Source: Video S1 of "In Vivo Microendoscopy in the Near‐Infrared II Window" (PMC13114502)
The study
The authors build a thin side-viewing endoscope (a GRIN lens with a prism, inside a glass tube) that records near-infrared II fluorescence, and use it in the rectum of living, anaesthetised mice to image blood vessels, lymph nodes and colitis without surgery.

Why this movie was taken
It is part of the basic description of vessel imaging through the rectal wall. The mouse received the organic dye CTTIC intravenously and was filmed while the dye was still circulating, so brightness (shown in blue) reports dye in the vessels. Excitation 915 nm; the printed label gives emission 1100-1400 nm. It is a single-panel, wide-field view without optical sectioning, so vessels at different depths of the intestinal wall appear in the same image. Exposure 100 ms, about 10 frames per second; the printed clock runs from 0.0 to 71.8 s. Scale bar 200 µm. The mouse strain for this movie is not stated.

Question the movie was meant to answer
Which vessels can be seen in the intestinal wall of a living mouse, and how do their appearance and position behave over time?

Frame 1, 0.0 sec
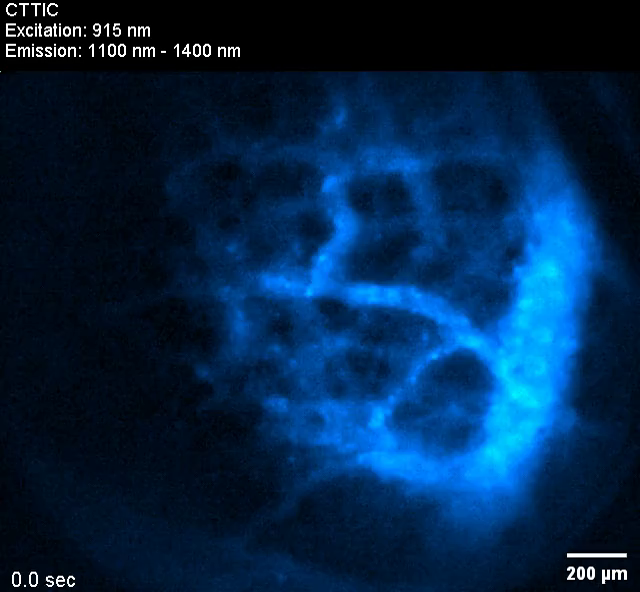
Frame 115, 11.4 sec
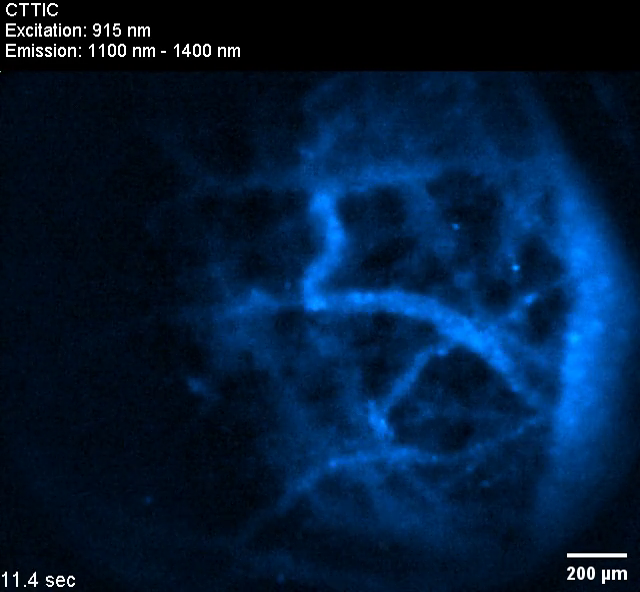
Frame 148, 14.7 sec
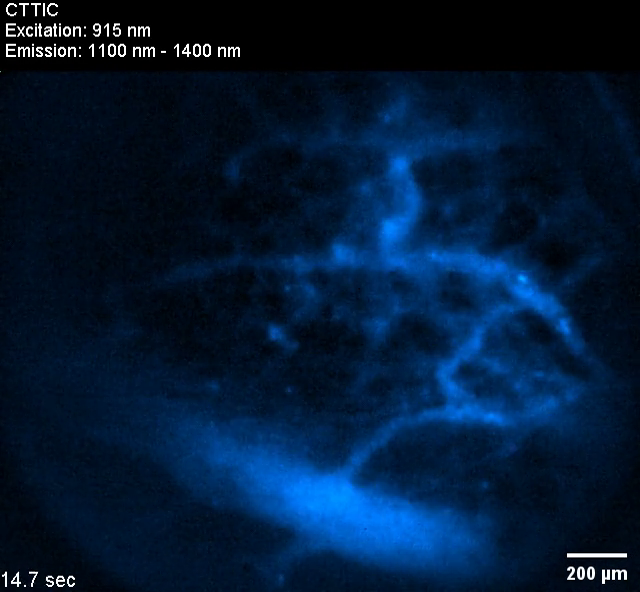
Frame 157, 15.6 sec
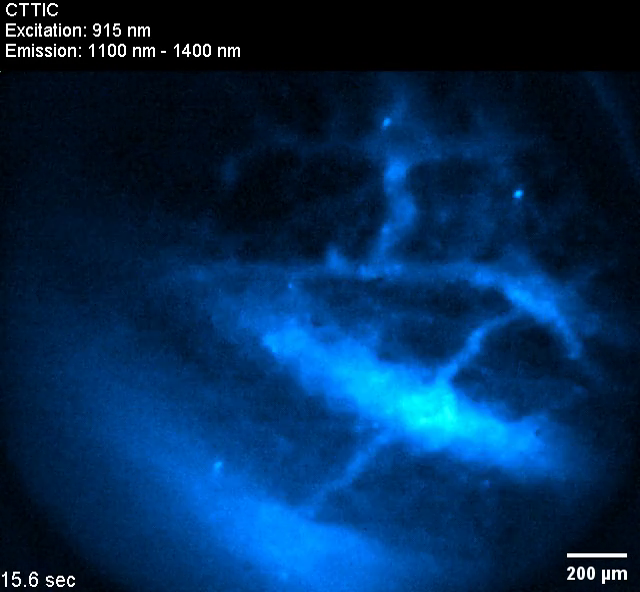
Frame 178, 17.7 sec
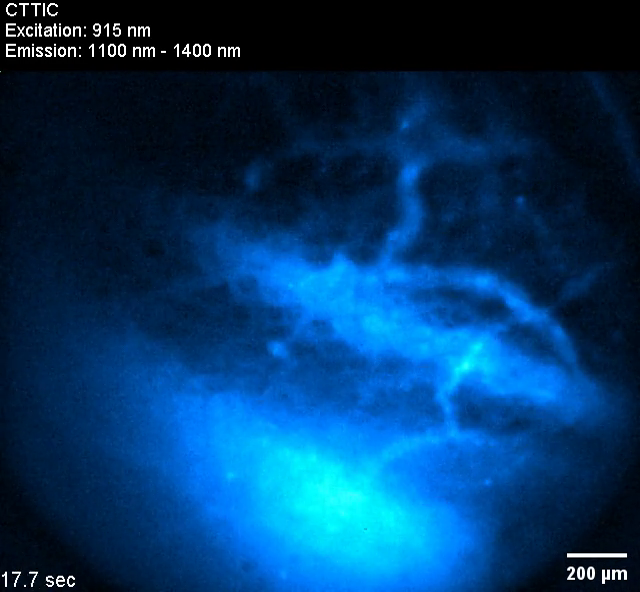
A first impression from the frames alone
The first and third recordings may show the same vascular landmark, with the deep vessel relocated. Seen: both recordings contain the same chain of vessels. A winding S-bend ends at a sharp corner, and a faint continuation leaves the corner in the opposite direction. A thick arch leaves the corner and curves down. A thinner branch from the arch descends to a kink and meets a lower vessel that closes a loop. A transverse vessel lies beside the top of the S-bend. Sizes and angles look similar by eye (S-bend a few hundred µm long, arch about 70-80 µm wide). The notes treated these as separate sites. Inference: this may be one site filmed twice. If so, a near-stationary plexus has had its deep vessels moved by more than half a millimetre between takes, and the two parallel bands of the first recording could be the two limbs of the third recording's fork. If they are different sites, the repeated pattern would suggest a stereotyped module of the rectal plexus. Either outcome changes how positional stability is read.

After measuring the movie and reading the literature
Same rectal vessels filmed twice, deep bands elsewhere
The first and third clips of this mouse rectum movie almost certainly show the same patch of gut-wall vessels, while broad blurred bands, probably deeper vessels, lie up to about a millimetre away relative to that patch; whether they are the same deep vessels in both clips is not known.

The rectal wall carries a branching plexus, and beneath it run broader, blurred vessels. Video S1 joins three recordings. The question was whether the first and third show one plexus filmed twice. Two tests could not be run: no acquisition record gives probe position or animal, and there are too few known sites to learn how common the pattern is.

The pixels nevertheless favour one site strongly. A winding vessel meets a sharp corner, an arch leaves it, a branch drops to a kink and a lower vessel closes the loop. A search with the third recording's pattern scored higher in 36 of 36 first-recording frames than in any of 25 second-recording frames. Mirrored patterns scored lower too. In reverse, the first recording's pattern was found in 8 of 8 early third-recording frames, but in only 8 of 13 later ones, when a bright trunk covers the S-bend. One mirrored score slightly exceeded the second-recording maximum, though not the true early scores. Nine branch points agree to 26 µm after an affine fit or 48 µm after rotation and scaling, against 14-19 µm within the first recording. The points were picked with the hypothesis known. Calibres agree. Small branches recur by eye, but the field outside the main vessels does not register significantly, and the upper right mismatches.

The second half of the claim is weaker. What is seen is that the broad bands lie 0.72-0.95 mm right of the corner early in the first recording and within about 0.25 mm of it in the third, with a different orientation. What is untested is whether they are the same vessel, how deep they lie and what moved them. Within the first recording a band climbs a fixed column by 0.57 mm in 1.2 s, so the offset between takes needs no special event. The plexus itself jumps by about 0.25 mm near 14 s, so it is not stationary. The fork idea is poorly supported: the first recording's bands are nearly parallel, while the fork's limbs open by 40-48°. Some right-hand glow may be folded wall or edge glare.

The paper already reports, without numbers, that vessels in different layers move relative to one another, and shows the third recording in Fig 2e. Figs 1, 2, 5, S4 and S9 do not say or show that two clips share a site. Finding a colon site again by its vessel branch points is known from a surgical window (PMC6906443). What remains is modest: clips one and three should not be counted as independent sites.

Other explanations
1. Stereotyped rectal module at two sites (0.04). Against: non-mirrored match with equal calibres and small branches; 0 of 25 second-recording frames match; not seen by eye in the vascular panels of Figs 2c, 5c and S9. Caveat: the second recording is only one other site, and S9 is inflamed, leaky tissue. 
2. Chance or overflexible fit (0.01). Against: permuted and mirrored controls. 
3. Replayed frames: excluded, bands, spots and scale differ. 
For the bands, overlapping possibilities: 
4. The two parallel bands of recording 1 are the two limbs of recording 3's fork (about 0.2, not excluded). For: two broad bands, 0.4-0.6 mm apart. Against: nearly parallel, whereas the limbs open by 40-48°. 
5. Different deep vessels, brought under the same wall by sliding or rotation (about 0.5). Fits the orientation change; untested. 
6. Part of the right-hand glow in recording 1 is folded wall or glare at the tube edge (about 0.2): broad, mesh-textured, beside a straight dark edge. 
7. Driver: gut motility, breathing or probe handling cannot be separated here.

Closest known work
PMC13114502 (source, opened): same layer motion, qualitative; does not say clips 1 and 3 share a site and gives no displacement. 
PMC6906443 (colon window, opened): nearest outside paper; the same colon site is found again over days by its vascular branch points, and motion of colonic vessels is measured; differs in surgical window and in not comparing wall with deep vessels. 
PMC10272736 (mouse colon vasculature, opened): vessels enter from mesentery to submucosa and connect; fixed tissue, no stereotyped arch motif in the passages read. 
PMC6468963 (multiphoton endomicroscopy, opened): repeated imaging of one animal's colon; no vessel registration in the passages read. 
Other titles from checks not opened. 
Left as new: only that these two published clips are one site, and the size of the wall-to-band offset there.

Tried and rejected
Whole-frame ridge registration gave 0.45-0.51 for recording 1 against 3 but controls reached 0.42, since large bands enter it; replaced by the motif search. Bright spots as fiducials: predicted positions miss those in frame 115 by about 20 px or more, so not used. Held-out field outside the core: not significant. Plexus tracking in the late third recording is unreliable (scores about 0.25-0.4 with jumps). A check returned nothing and was rerun in parts; the reciprocal half of a check did not finish and was rerun as a check.

